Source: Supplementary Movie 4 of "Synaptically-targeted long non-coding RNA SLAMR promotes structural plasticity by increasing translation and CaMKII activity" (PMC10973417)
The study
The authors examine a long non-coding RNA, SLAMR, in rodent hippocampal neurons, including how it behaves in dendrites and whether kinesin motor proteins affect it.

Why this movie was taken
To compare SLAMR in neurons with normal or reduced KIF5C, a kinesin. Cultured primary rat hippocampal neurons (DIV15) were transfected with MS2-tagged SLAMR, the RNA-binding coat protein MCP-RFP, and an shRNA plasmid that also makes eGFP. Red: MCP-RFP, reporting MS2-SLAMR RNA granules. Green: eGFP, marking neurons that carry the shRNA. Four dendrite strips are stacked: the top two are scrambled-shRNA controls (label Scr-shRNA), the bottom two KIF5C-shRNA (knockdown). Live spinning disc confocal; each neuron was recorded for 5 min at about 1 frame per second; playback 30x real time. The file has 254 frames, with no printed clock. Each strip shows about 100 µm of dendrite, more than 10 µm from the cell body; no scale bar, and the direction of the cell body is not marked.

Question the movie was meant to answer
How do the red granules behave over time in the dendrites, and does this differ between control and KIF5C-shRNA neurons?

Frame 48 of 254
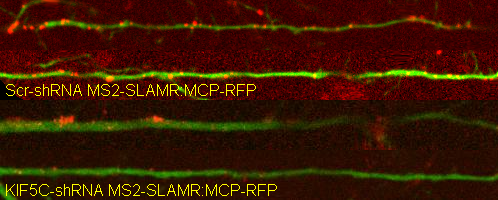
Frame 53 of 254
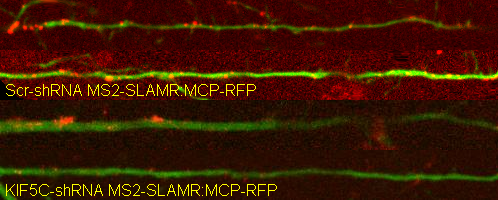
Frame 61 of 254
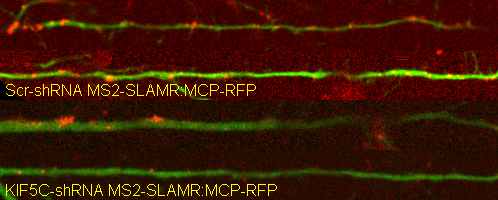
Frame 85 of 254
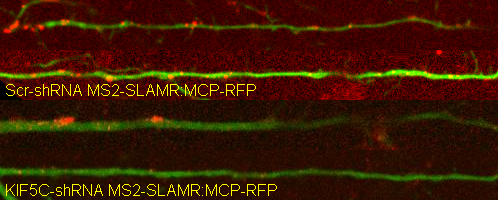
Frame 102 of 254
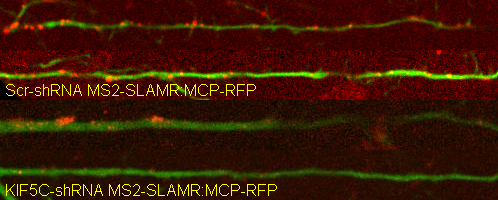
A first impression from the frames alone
A compact MCP-RFP rod becomes a string of separate round lobes within four minutes. Seen in frames: the body is one smooth rod through about frame 58, its outer end extends from about frame 73, it is two-lobed by frames 85-109, and after about frame 174 it looks like several beads, with one small round spot standing apart on the branch side. The neighbouring row does not stretch with it, so dendrite drift alone does not explain the change. Inference: this could be a SLAMR reservoir at a branch point that is loosening or shedding granule-sized units. If so, a parked store would be a source of transport granules. Alternatives are rotation or tilt through focus, reporter aggregate, or organelles in a crossing process. I saw no shed bead run down the shaft.

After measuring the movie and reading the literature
A bright RNA-reporter clump keeps changing shape
In one neuron, a bright clump of RNA reporter at a dendrite branch splits, partly rejoins and splits again over about four minutes, and the one clear fast granule seen next to it travels toward it, so the claim that it is a store shedding granules is not supported.

The tests that would settle what this object is cannot be run on this file: unclipped z-stacks, an MCP-RFP-only control, and SLAMR FISH on the body. What follows concerns one body in one neuron.

In this control neuron a very bright MCP-RFP body sits where a side branch leaves the dendrite; Supplementary Fig. S3A places this end about 27 µm from the soma. The first reader saw a rod break into beads and asked whether a parked RNA store was shedding transport granules.

The shape change is real. Drift is at most a quarter of a pixel and neighbouring spots do not broaden. Early smoothness is exaggerated by clipping, but brightening and re-clipping late frames still leaves a gap. Against this, eGFP near the body sharpens slightly late, so a local focus change is possible.

Steady break-up is the wrong description. The outer gap opens from about frame 75, is deepest near frame 115 (valley/peak 0.45), and has closed by frame 147 (0.94). A second gap, on the branch side, opens after about frame 179. At frames 249-250 the middle lobe falls into the lower one, leaving two compact spots. Lobe counts showed no trend.

The one clear fast granule on the side branch, at frames 171-174, moves toward the body at about 1 µm/s and vanishes a few pixels from its tip. No gain in the clipped body could be measured. A dim parked granule that it passes loses about half its signal (1176 to 648), but the runner does not grow brighter, so pick-up is unproven. That dim granule, first seen at frames 94-98, is the only candidate for something released. No shaft run visibly starts at the body.

All 7 full-length MS2-SLAMR clusters measured in Movies S1, S2, S6 and S7 rearranged (first-to-last correlation 0.72-0.90, against 0.96-0.98 in two MCP-alone regions). A plain correlation did not separate the groups, and MCP alone had no clusters to compare. A body in the KIF5C-knockdown strip changed similarly (0.85 against 0.84).

My reading (inference): several small reporter-bearing particles crowd at a branch and shift about. Aggregated MCP remains possible: MCP-mCherry alone aggregates in neurons (PMC10914971), and a reviewer raised MCP signal without SLAMR. Large immobile MS2-RNA puncta at branching regions are known with STAU2 overexpression (PMC13335923), synaptic docking is known (PMC6639396), and fission and fusion are standard in RNA granules (PMC6890474). The source paper plots the body as an unmarked band. What is left as new is one minutes-long opening and resealing.

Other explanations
(a) Reporter aggregate or lysosome-held RFP in a moving group, about 23%. For: MCP-mCherry alone aggregates in neurons, some mobile (PMC10914971); no MCP-RFP-alone control was among the movies opened (the MCP-alone strips are tied to the tdMCP-GFP figures by their legends). Against: imaging 12-20 h after transfection, before the 22-24 h warned of. Not excluded; it overlaps with the best explanation, which does not name the particles.
(b) Unchanged object tilting or moving through focus, about 13%. For: single plane, late rise in near-body eGFP sharpness. Against: neighbours do not blur, whole-dendrite sharpness is flat, and the two gaps open at different times.
(c) Store shedding granule units, about 7%. For: the dim spot at f94-98 (1 possible event). Against: the 1 clear fast run goes inward, 0 shaft runs visibly start at the body, gap 1 reseals.
(d) Saturation plus bleaching only, about 2%. Against: re-clipping test, reversible gap, moved outer end.

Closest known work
Nearest: PMC13335923 (opened in passages): large immobile STAU2/RGS4-MS2 puncta in protruding and branching dendrite regions, while smaller ones move. Same: big parked MS2-RNA bodies at branch regions. Differs: STAU2 overexpression, no SLAMR; lobe opening and resealing not in the passages read.
PMC6639396 (opened in passages): MS2 granules dock and undock at synapses with intensity changes. Differs: no branch-point body.
PMC10914971 (opened in passages): MCP-mCherry alone aggregates, some mobile, from 22-24 h. Same: the artefact risk. Differs: no lobe dynamics in the passages read.
PMC6890474 (opened in passages): calls fission and fusion basic features of phase-separated RNA granules; shows ANXA11 puncta fusing in U2OS cells.
PMC10946522, PMC5783941, PMC13739103, opened in passages: no body splitting in the passages returned.
Left as new: only that one parked MCP-RFP body at a branch opened and resealed within minutes, with one granule moving toward it. That is a single case.

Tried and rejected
Total red in the body (18915 to 14750 with clipped pixels) shows neither loss nor gain. The tip-lobe sum (1132 to 720 to 1024-1419) is not interpretable because lobes shift within the box. Counting local maxima gave 2-4 with no trend: this test did not support an increasing number of lobes. Plain correlation did not separate SLAMR clusters from MCP alone. The 10-frame step test for the parked spot puts the largest drop at f175, but its size (-884) includes the runner's own light at f173-175; the cleaner figure is 1176 to 648. First boxes on strips 2 and 3 were misplaced, redone in a check. Lobe against single-granule brightness could not be compared because lobes clip.

